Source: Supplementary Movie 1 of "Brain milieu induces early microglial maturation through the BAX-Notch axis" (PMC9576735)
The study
The authors ask how the brain environment influences the development of microglia, the resident macrophages of the brain. They use live imaging of transparent zebrafish larvae and a mutant, bax cq55, which carries a point mutation in baxa, the zebrafish homologue of the pro-apoptotic factor BAX.

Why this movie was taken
It is part of the basic description of these cells in living, anaesthetised larvae. The red signal is coro1a-DsRed, which labels myeloid cells, including microglia and their precursors. Three panels are shown side by side, all midbrain: wild type at 2 days post-fertilisation (dpf, left), wild type at 3 dpf (middle) and bax cq55 mutant at 3 dpf (right). Asterisks, arrows and arrowheads mark example cells in the left, middle and right panels respectively. The printed clock appears to be hours:minutes (the paper mentions 145 min of tracking); it reads 02:00 and 02:25 in the first and last usable frames. The frame interval is not known. Scale bar 20 µm.

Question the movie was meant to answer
How are the labelled cells distributed, what shapes do they have, and how do they move, in each of the three conditions?

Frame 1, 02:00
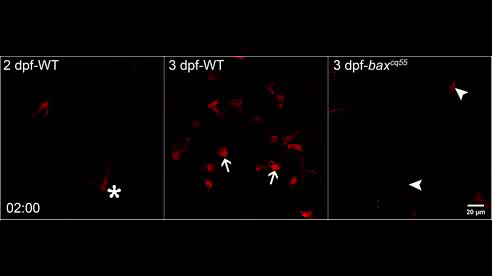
The cells here are the brain's resident macrophages and their precursors, marked by DsRed under the promoter of coro1a, a leukocyte actin regulator; because neutrophils can also express it, the label alone does not prove microglial identity. In zebrafish, other work shows that primitive macrophages born outside the brain enter the midbrain from about 2 dpf, drawn partly by dying neurons, which they engulf and digest. Bax permeabilises mitochondria to commit cells to apoptosis, so the baxa mutation should leave fewer corpses to attract, feed and perhaps mature these cells. The comparison therefore probes whether neuronal death shapes colonisation, form and movement.

At 02:00 the wild-type midbrain at 2 dpf holds only about two clear cells, both narrow and elongated, as expected of early, migrating colonisers. By 3 dpf, wild-type tissue holds well over a dozen, many with compact bodies, including those at the arrows, and a few with short extensions; this fits settled, phagocytic microglia, though no engulfed cargo can be resolved. The 3 dpf mutant has only a few dim cells, closer to the younger brain in number. Dim signal and heavy compression could hide thin processes or faint cells, and one frame cannot show motility.

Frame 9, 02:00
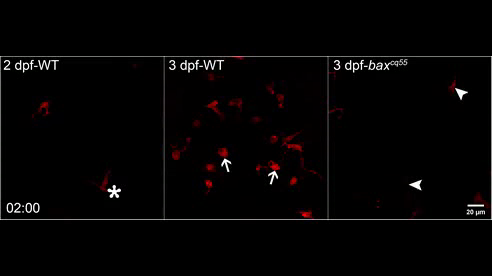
No cell has moved: the clock still reads 02:00, and the picture of the same instant has only sharpened as compression cleared, so this interval says nothing about motility. It does show form better. In the 3 dpf wild type, many cells are compact and rounded, and the cell at the right-hand arrow now carries a ring of DsRed around a dark centre. Cytoplasmic DsRed is excluded from large vacuoles, so this could be a phagosome holding a dying neuron, which softens my earlier remark that no cargo could be resolved. A curled process would look similar, and no corpse is labelled.

Other cells in that brain are elongated, one with a long thin extension, so the population is mixed. At 2 dpf, the cell by the asterisk sends out fine, diverging processes, probably exploratory protrusions. The mutant still shows only a few dim cells, one slender and curved, so its sparseness was not just a result of blurring.

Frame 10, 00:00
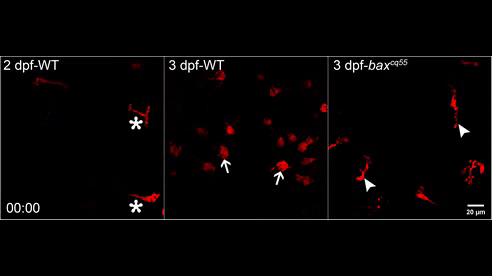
The clock has reset to 00:00, so this is the start of the recording and the earlier picture is two hours later. Read forward, the marked 3 dpf wild-type cells stay almost in place, one keeping its position and the other ending within about 10 µm, as expected of settled macrophages, although neighbouring cells rearrange. In other work, microglia of the 3 dpf zebrafish tectum also have limited mobility, averaging about 0.7 µm/min (PMC9674339). Most are compact at the start.

The 2 dpf cells begin thin and branched, or with a broad body and long tail, and occupy different places by 02:00. This suggests migrating, searching cells, though identities cannot be followed across the gap. The mutant cells share that slender, branched form. If the arrowheads follow the same cells, the lower one ends roughly 50 µm away. The upper one's later body lies within its own early outline, so it has mainly given up its lower half, and its body has shifted only about 25 µm. The 3 dpf mutant cells therefore resemble younger wild-type ones in shape, perhaps because fewer apoptotic neurons hold and feed them.

About six mutant cells, several bright, are present here against a few dim ones at 02:00; bleaching, focus or departure could explain the loss.

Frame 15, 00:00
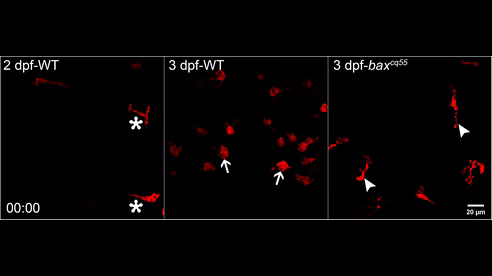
The cells have not changed: the clock stays at 00:00 and every cell body and process holds its position, so this is the same instant held on screen. It adds no evidence about motility, and the stillness of the 2 dpf and mutant cells here does not count against the migration inferred from the later positions.

The starting shapes do bear on how these cells work. In the 3 dpf wild type, the compact cell at the right-hand arrow carries short, fine projections, so a rounded macrophage can still be probing its surroundings, probably with actin-based protrusions. In the mutant, the cell at the lower arrowhead is a thin, bent strand with side branches, and another is a wedge with a tapering end. Such polarised forms suit cells threading between neurons, but shape alone cannot show which end leads, or that reduced neuronal death caused the difference.

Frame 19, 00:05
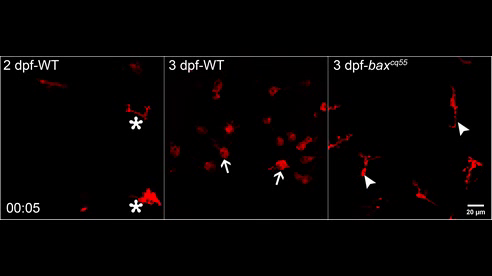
At 2 dpf a fast, very bright cell probably moves onto the cell by the lower asterisk. The outline there turns within five minutes from a body with a tail into a broad, peaked shape, and the nearly saturated area more than doubles, while the thin tail stays. Remodelling of one cell should not add that much DsRed, and a bright sliver present at the field's edge at 00:00, about 24 µm away, has gone. The peak is therefore probably two overlapping cells, although this view alone cannot separate them. The upper cell only reshapes: it shortens one arm by around 8 µm and keeps its bent axis, as expected of extension and retraction in place.

In the mutant, the cell at the lower arrowhead gains a forked upper end, the wedge-shaped cell puts out a branched process, and a cell at the field's edge shows more branches. These cells therefore actively probe, even with neuronal apoptosis presumably reduced.

The arrowed 3 dpf wild-type cells stay in place and compact, although one neighbour elongates around a dark centre, perhaps a vacuole. Settled cells are thus not inert.

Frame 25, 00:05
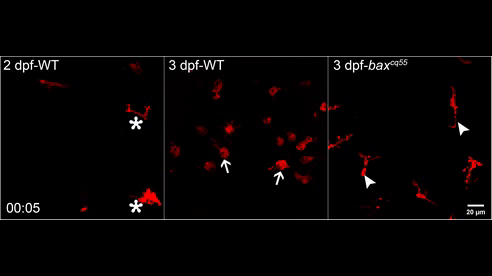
The cells did not visibly change: the clock stays at 00:05 and every body and process holds its place, so this is the same instant and adds nothing about motility.

The held picture does bear on what the 3 dpf wild-type cells may contain. Several, not just one, enclose a dark centre a few micrometres wide, including a compact cell with a short tail and the small ring at the end of an elongated cell. Phagosomes holding dying neurons would look like this, but I should add an alternative to my earlier reading: DsRed forms a large tetramer that may be partly kept out of the nucleus, so some dark centres could be nuclei. The thin mutant cells show no clear rings, as expected if they have less to engulf, though such narrow bodies could hide small vacuoles. Another compact wild-type cell bears fine radiating projections, so rounded cells may still sample their surroundings.

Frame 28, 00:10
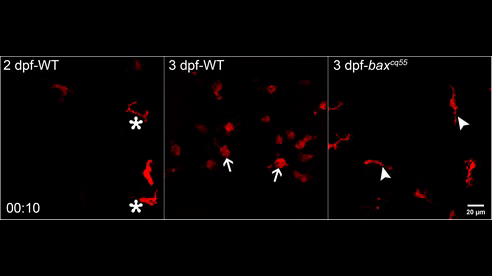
The 2 dpf and mutant cells now relocate as well as reshape, while the 3 dpf wild-type cells hold their ground. At 2 dpf, the broad shape by the lower asterisk resolves into two bodies, one L-shaped and still there, the other elongated, much brighter and about 30 µm away. The bright one has therefore moved on at roughly 6 µm/min, about the pace at which it seems to have come from the field's edge. Such speed and DsRed level suit a passing macrophage or a neutrophil, which coro1a also labels; division of the asterisk cell is unlikely, because the extra brightness arrived before the separation. Another cell bends and shifts about 12 µm.

In the mutant, the cell at the lower arrowhead swings nearly a right angle, replacing its forked end with a single curved strand about 15 µm away. Its wedge-shaped neighbour and the cell near the edge pull in branches, so probing is reversible, probably through rapid actin turnover.

The arrowed wild-type cells shift only about 2–3 µm, and the left one keeps a fine process. If neuronal corpses help anchor such cells, the mutant's mobility fits, but this does not test it.

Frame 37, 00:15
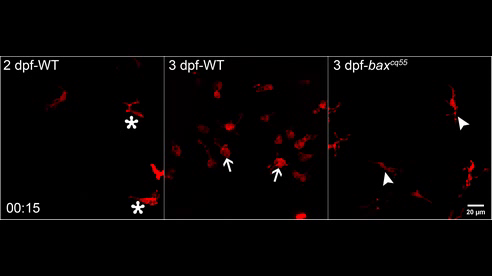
The 2 dpf cells keep changing place and shape. The very bright visitor becomes Y-shaped where it meets the field's edge. Its visible part shifts roughly 10 µm, but it is smaller than before, so some of the cell has probably already left and the true travel is larger. The L-shaped cell it passed stays put but extends a thin process and frays its upright arm, so probing need not carry the body along.

In the 3 dpf wild type, the arrowed bodies hold still, yet a nearby compact cell gains a beaded thread about 25 µm long. This could be a fast exploratory process, or another cell's process entering focus. A much brighter cell appears at the field's lower edge, so the population is not closed; its identity is uncertain.

In the mutant, the lower arrowhead cell shifts about 10 µm and dims, perhaps by changing depth. The upper one stays in place while its lower end branches, so reduced apoptosis does not make every cell travel continuously.

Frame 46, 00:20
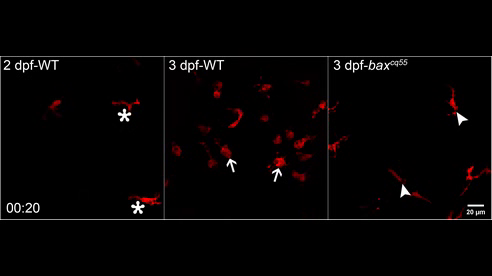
The 2 dpf and mutant cells migrate by committing to one process and withdrawing others. At 2 dpf, the upper asterisk cell swaps a zigzag for a T-shape, reaching about 13 µm beyond its old outline as its trailing arm goes; the lower one loses its upright arm. In the mutant, the lower arrowhead cell straightens and advances about 18 µm toward a stationary neighbour, nearly 4 µm/min, while the upper one retracts its lower branches but stays put, as before.

Compactness in the 3 dpf wild type is not fixed. The arrowed cells barely move, and the right one again surrounds a dark centre, but the bright rounded cell above the left arrow becomes a curved crescent. It begins at the old body and follows the direction of its thin process, so the body probably flowed along it.

The very bright visitors to both wild-type fields have gone, so they were perhaps neutrophils or passing macrophages.

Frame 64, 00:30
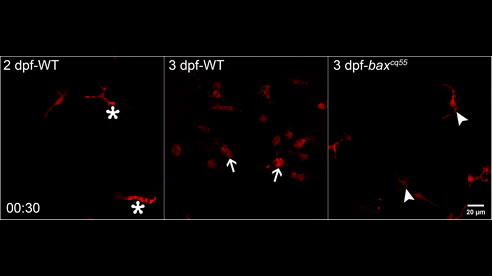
The 2 dpf cells migrate by pathfinding: they extend, branch and then commit. The upper asterisk cell first sends a thin process with a forked tip ahead while its thicker body lags; five minutes later the branch point has moved forward and the rear has withdrawn. It gains roughly 30 µm in ten minutes, about 3 µm/min, probably by actin-driven protrusion ahead and contraction behind. The lower one lengthens forward by about 15 µm with little rear movement.

In the 3 dpf wild type, the arrowed cells hold still, but the crescent-shaped one appears to gather into a lumpy body, then stretch into a straight rod about 20 µm from its start. If it is one cell, it turned rather than continuing along its earlier process, so a mobile minority lives among settled macrophages.

In the mutant, the lower arrowhead cell draws in its rear and gains another 10 µm or so by 00:25, then stalls beside its neighbour, short, branched and dimmer. The upper one curls and regrows processes in place. The edge cell now shows small loops, perhaps vacuoles or folded processes, so a lack of rings in mutants is less certain.

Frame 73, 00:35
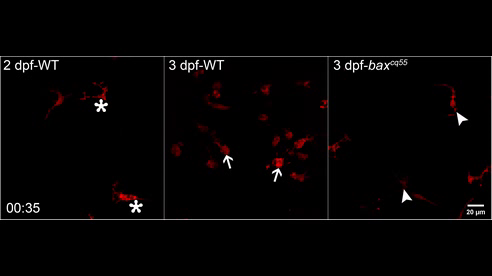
The two 2 dpf cells now concentrate on one side and give up the other. The lower asterisk cell gathers its stretched body about 15 µm toward one end, where a frayed, branched protrusion appears, while the opposite end thins to a faint tail. This suits actin-driven protrusion with myosin contraction pulling in the rear, though neither is labelled. The upper cell loses its thick trailing arm, about 13 µm, and branches elsewhere, but its branch point barely advances, so withdrawal and forward travel need not coincide.

In the 3 dpf wild type, the arrowed bodies stay put. The left one rounds up yet shows a process about 13 µm long, so anchoring still permits probing. The rod-shaped cell bends into a short arc, perhaps turning again.

The marked mutant cells also hold position, with the upper one shortening its side branch. The edge cell's loops open into simple arms, favouring folded processes over the vacuoles I suggested.

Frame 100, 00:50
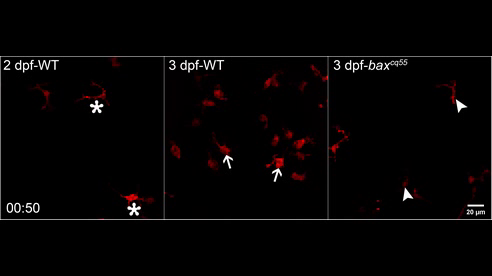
The 2 dpf cells now reverse choices they seemed to have made. The lower asterisk cell abandons its frayed end, raises a curved arm on the opposite side by 00:45, then withdraws that too and contracts into a compact body with fine processes both ways. My reading of a one-sided commitment was therefore premature; its protrusions probably compete before one wins. Its unmarked neighbour near the upper asterisk cell drops its tail and shifts about 15–20 µm within ten minutes, then mostly reshapes. The upper asterisk cell instead holds its branch point while lengthening a thin arm.

In the 3 dpf wild type, the arrowed bodies remain fixed, and the left one keeps a process about 20 µm long for ten minutes, so its probing can be sustained. The arc-shaped cell appears to gather back into a short, compact body.

In the mutant, the upper arrowhead cell keeps its hooked end but loses roughly 15 µm of its lower end, probably by rear retraction, so its bright body shifts about 10 µm toward the hook. It is travelling slowly, not only trimming a branch. The lower one stays put and faint, perhaps out of focus.

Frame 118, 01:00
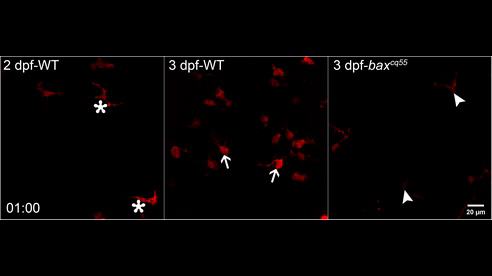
The 2 dpf cell at the lower asterisk now resolves its competing protrusions by moving its body into one of them. From its compact form it shifts roughly 20 µm by 00:55, into the space of the fainter swelling beside it, and spreads a T-shaped end. By 01:00 that front has stalled while the body fills it and the rear thins to a tail. Protrusion and rear withdrawal thus overlap in steps, probably through actin and myosin, supporting the competition I proposed. The upper asterisk cell drops its rearward arm and extends a thin process on the other side, so it is still reorienting.

In the 3 dpf wild type, the arrowed bodies stay anchored while their probing changes: the right one extends a process about 20 µm long as the left one's fades. In other work at this age, branches of about that length contain microtubules as well as actin and capture dying neurons at their tips (PMC9674339), but no capture is visible here. An elongated neighbour rounds up around a persistent dark centre, probably a vacuole or nucleus.

In the mutant, the upper cell withdraws the rest of its lower stem up to the branch point and grows a short upright arm beyond it, so its body gains another 8 µm or so. Several cells dim together, so focus drift or bleaching may exaggerate the retraction but not the new arm.

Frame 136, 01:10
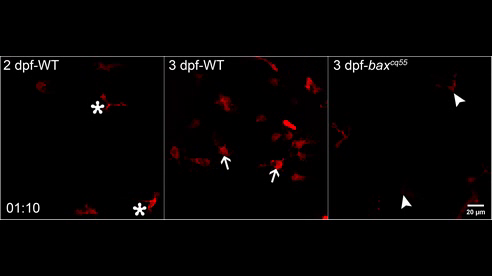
The 2 dpf cells now favour retraction. The lower asterisk cell draws in its rear tail while keeping its upright front, completing the step it began, and the upper one shortens one arm but keeps its long opposite process. An unmarked neighbour collapses from a hooked strand about 30 µm long into a ring about 13 µm wide by 01:05. Its dark centre could be a phagosome or the nucleus, so rounding is not unique to 3 dpf, although a focus shift could hide its processes.

In the 3 dpf wild type, the arrowed cells stay anchored as others travel. A cell below the left arrow appears to stretch toward its neighbour, then shortens about 14 µm away; a second cell passing through is also possible. A bright cell enters from the field's edge and gains at least 25 µm, while a very bright, smooth rod appears within five minutes, another possible neutrophil or fast-moving macrophage.

In the mutant, the upper cell stays put and keeps its three-armed shape, its side arm fainter but present. Elsewhere, beside a thin strand at the field's edge, the DsRed signal rises several-fold as a broader body gathers there. A cell probably flows in along its own process, so mutant cells still travel.

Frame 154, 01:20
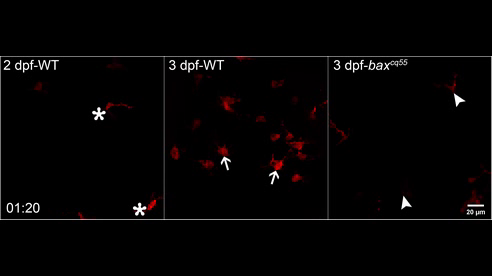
The 2 dpf cells now simplify into single-axis shapes, with one probably migrating out of view. By 01:15 the upper asterisk cell drops its side branch and becomes one curved strand about 30 µm long, its tip roughly 7 µm further on. The lower one draws in both ends to a short rod. A neighbour stretches along the field's edge, then nearly disappears by 01:20. The unmarked ring-shaped cell closes into a small body within five minutes, so its dark centre was more likely a folded process or a focus effect than the phagosome I suggested.

In the 3 dpf wild type, the arrowed bodies stay anchored, but the right one swaps its sideways process for a thin one toward nearby cells, then shortens it and bears a small cup beside its body, possibly phagocytic. The bright rod vanishes within five minutes, supporting a fast, separate visitor. The bright cell that entered from the field's edge apparently travels on, about 30 µm in ten minutes, and dims, perhaps by moving in depth.

The marked mutant cells stay put. One edge cell loses its fork, probably by retraction, while the body gathering at the opposite edge becomes broad, so these cells take different courses within one brain.

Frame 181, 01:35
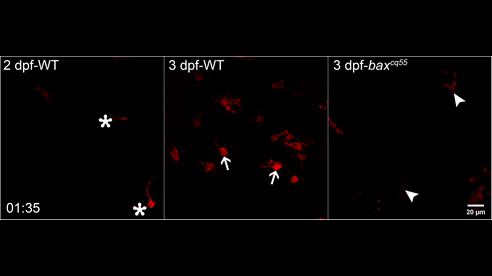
The two 2 dpf cells again choose between processes, with opposite outcomes. The lower asterisk cell frays into short prongs by 01:25, then replaces them by 01:30 with a single process about 30 µm long. Its tip later curves while the body stays put, so it is probably searching before it moves. The upper cell shortens its long strand, breaks into separate spots, then remains only as a thin streak about 15 µm away, where a faint arm already pointed. It probably moved into that arm while leaving the focal plane; cell fragmentation is less likely but not excluded.

In the 3 dpf wild type, the arrowed bodies stay anchored. The right one's cup gives way to a sideways process. Losing a cup does not argue against phagocytosis: in other work at this age about 40% of cups formed around dying neurons are aborted (PMC9674339). Here, though, neither cargo nor closure is visible. Two adjoining compact neighbours become a continuous band, through contact or elongation. Brief bright visitors appear about 140 µm apart, so they are probably different cells.

The upper mutant cell rearranges its branches in place; the lower one is too dim to judge.

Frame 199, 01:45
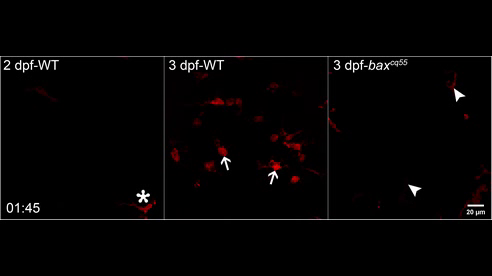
The lower-asterisk 2 dpf cell abandons the process it was searching with. The process of about 30 µm shortens to roughly 13 µm with a curled tip by 01:40, then gives way by 01:45 to a long, thin one at nearly a right angle, while the body flattens but barely relocates. This supports my reading that it searches before moving: a process can grow and be withdrawn without pulling the body after it. Its growth presumably needs actin assembly; in settled microglia at 3 dpf, long branches also contain microtubules, unlike the fast, thin filopodia (PMC9674339). The upper-asterisk cell is gone by 01:40, most likely having left the focal plane.

In the 3 dpf wild type, the arrowed cells remain anchored, the right one bearing a small loop again, so a phagocytic cup stays possible but unproven. The continuous band resolves into a bright elongated cell beside two dimmer bodies, favouring contact between cells over the elongation of one.

The upper mutant cell stays put and still reshapes its branches. A round body about 5 µm wide appears nearby within five minutes, perhaps a cell entering focus or a fragment. The lower mutant cell remains too faint to judge.

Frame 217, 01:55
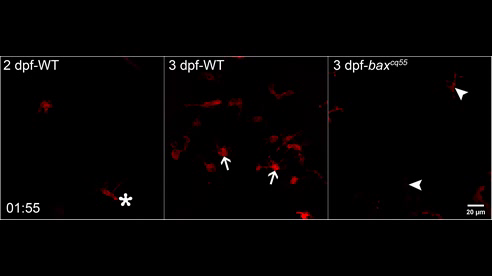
The lower-asterisk 2 dpf cell commits to one process. It stretches along the thin extension it grew by 01:45, then by 01:55 its body lies about 45 µm away in that direction, mostly travelling in the last five minutes at about 7 µm/min. It already carries a fine side branch, so it probes again on arrival. This supports my search-then-move reading, probably actin-led protrusion followed by rear contraction. Elsewhere, a faint streak gives way to a compact body about 15 µm away, which then grows short projections; it could be the same cell rounding up, or another entering focus.

In the 3 dpf wild type, the arrowed bodies stay anchored, but their neighbours probe strongly. The elongated cell sends out a process roughly 25 µm long, and a compact cell loses its dark centre while extending a hooked arm. That centre could have been a digested phagosome or a fold, but not a lasting one.

The upper mutant cell branches in place, but others move. A slender cell at the field's edge withdraws out of view as another's process enters close by, and a thin cell appears along the lower edge. The nearby round body vanishes within five minutes, favouring a cell crossing the focal plane.

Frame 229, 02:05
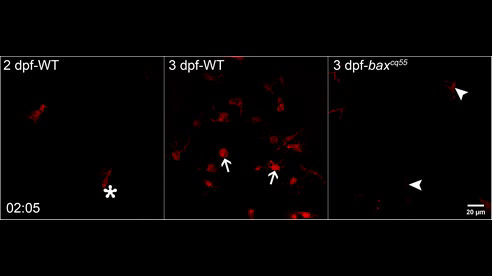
The lower-asterisk 2 dpf cell gives up its new direction within ten minutes, so each commitment lasts only one step. Its body swings nearly a right angle and shifts about 20 µm, leaving from the end that bore a faint stub, not along its longer fine branch, which disappears. The 02:00 picture, shown ahead of the recording, belongs here: the body is already swung round and tapers into an upright process, which it fills by 02:05. The most conspicuous process therefore need not win; adhesion or a local cue probably decides which one the body follows. The upper cell changes from a compact, spiky body to a rod about 25 µm long, so rounding there was a pause between moves.

In the 3 dpf wild type, the left arrowed cell retracts its projections into a smooth sphere, while the right one keeps its radiating processes, so anchored cells probe independently. The elongated neighbour becomes a compact body about 20 µm away. At 02:00 it is bent into a V with one limb pointing to that spot, so it probably travelled along the limb rather than simply retracting.

The upper mutant cell stays put and loses its upright branch while its body stays equally bright, which favours real retraction over fading.

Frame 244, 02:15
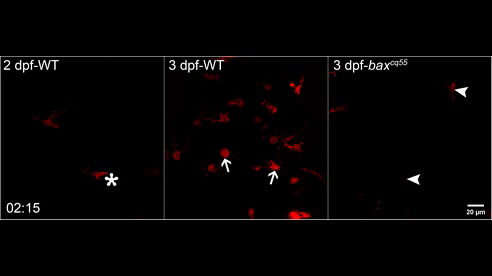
The two 2 dpf cells again let a new process redirect them, but at different stages. The lower-asterisk cell turns nearly a right angle by 02:10, its thin new process extending from the side that bore a faint stub. The body creeps only about 4 µm that way by 02:15 while the tip forks and a faint side strand disappears, so it is still searching. The upper cell swings onto a new axis by 02:10 with its body in place. Its body then moves roughly 17 µm into its branched end by 02:15, over 3 µm/min, and opens two arms ahead of a thin remnant. Here the body did follow a conspicuous process, so selection is variable.

In the 3 dpf wild type, the arrowed bodies stay anchored. A very bright cell appears by 02:10 and has prongs five minutes later. Unlike the brief, smooth visitors, it lingers and branches, so a mobile macrophage is plausible.

The upper mutant cell stays put with a simple upright form; the lower is too faint to judge.

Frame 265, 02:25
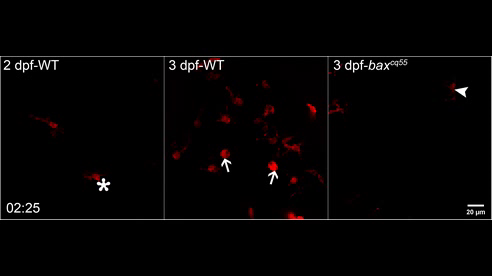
The 2 dpf cells keep searching without settling on a direction. The lower-asterisk cell swaps its forked process for a hooked one roughly 20 µm long on another side by 02:20, then drops that for a short process back near the first direction, while its body shifts only about 5 µm. The upper cell pulls into a small body, loses its outward arm and regains a process nearly 30 µm long where I saw a thin remnant, with fine prongs opposite. That rear was therefore not simply being discarded, though refocusing could contribute.

In the 3 dpf wild type, the right arrowed cell withdraws its radiating processes into a bright sphere, just as its left counterpart did earlier, so rounding and probing are reversible states of anchored cells. The bright pronged cell apparently becomes a rod and moves about 33 µm, roughly 3 µm/min, supporting a mobile myeloid cell, but not its identity.

In the mutant, the upper cell stays put and the edge cell branches again. The lower cell is no longer detectable or marked, so its fate is unknown.

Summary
Coro1a-DsRed-positive macrophages, probably microglia and their precursors, switch between searching, travelling and staying put. At 2 dpf, a few elongated, branched cells extend competing processes, then move into one. The lower-asterisk cell stepped about 20 µm by 00:55, searched with a long process at 01:30–01:45, moved about 45 µm by 01:55, then turned and was still redirecting its processes at 02:25. Actin-led protrusion and rear contraction probably drive these steps.

At 3 dpf, the wild-type midbrain holds well over a dozen mostly compact cells. The arrowed bodies stay anchored, ending about 2 and 11 µm from their starts, while processes come and go, and both end as near spheres; some neighbours travel. Limited mobility is also reported for tectal microglia at this age (PMC9674339). Dark centres suggest phagosomes, but some were transient and no corpses are labelled.

The baxa mutant starts with about six slender, branched cells. The lower arrowhead cell travels until about 00:25, then stalls and fades. The upper one draws its rear in, shifting its body about 25 µm in the first hour, then remodels in place. Unmarked cells enter and leave at the field's edges. Reduced neuronal death plausibly underlies these differences, but apoptosis was not imaged.

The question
The movie answers this partly. Cells are sparse, elongated or branched and mobile in the 2 dpf wild type; numerous, mostly compact and locally anchored in the 3 dpf wild type; and sparse and branched in the 3 dpf mutant. Early frames, such as 00:05, show distribution and shape best. Comparing 00:05, 00:35, 01:35 and 02:25 shows persistent arrowed wild-type bodies against relocating 2 dpf cells.

Mutant motility is mixed: the lower cell moves roughly 50 µm between 00:05 and 00:25, about 2.5 µm/min, while the upper one makes one slow shift. An edge cell withdraws from view by 01:55, and a broad body that gathers at another edge from about 01:10 leaves by 02:15. The mutant thus resembles the 2 dpf brain in shape, number and, in part, movement. Its cells and fixed specks dim over the first hour, which limits later counts and shapes. One field per condition cannot establish population averages or cause.

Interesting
First, a conspicuous process does not reliably predict travel at 2 dpf: processes were abandoned around 01:45 and 02:05, yet the upper cell followed one by 02:15. Adhesion or local cues may select the winner. Confidence is moderate; fast volumetric imaging with actin, microtubule and myosin reporters, plus local myosin inhibition, could test this.

Second, branched form and travel separate in the mutant, where the upper cell keeps its branches for over two hours but relocates only about 25 µm. Reduced apoptosis might affect shape and anchoring differently. Confidence is low, given few cells and fading; track many cells in depth with a neuronal-death reporter, restoring baxa only in neurons or only in macrophages.

Third, very bright cells cross both wild-type fields. One at 2 dpf passes over the lower-asterisk cell at 5–6 µm/min and reaches the field's edge by 00:15. At 3 dpf some appear and vanish within minutes, while others linger and travel, one apparently about 33 µm by 02:25. They may be neutrophils and mobile macrophages. I am fairly sure of the transience, not the identity; co-label with mpx and mpeg1 reporters.

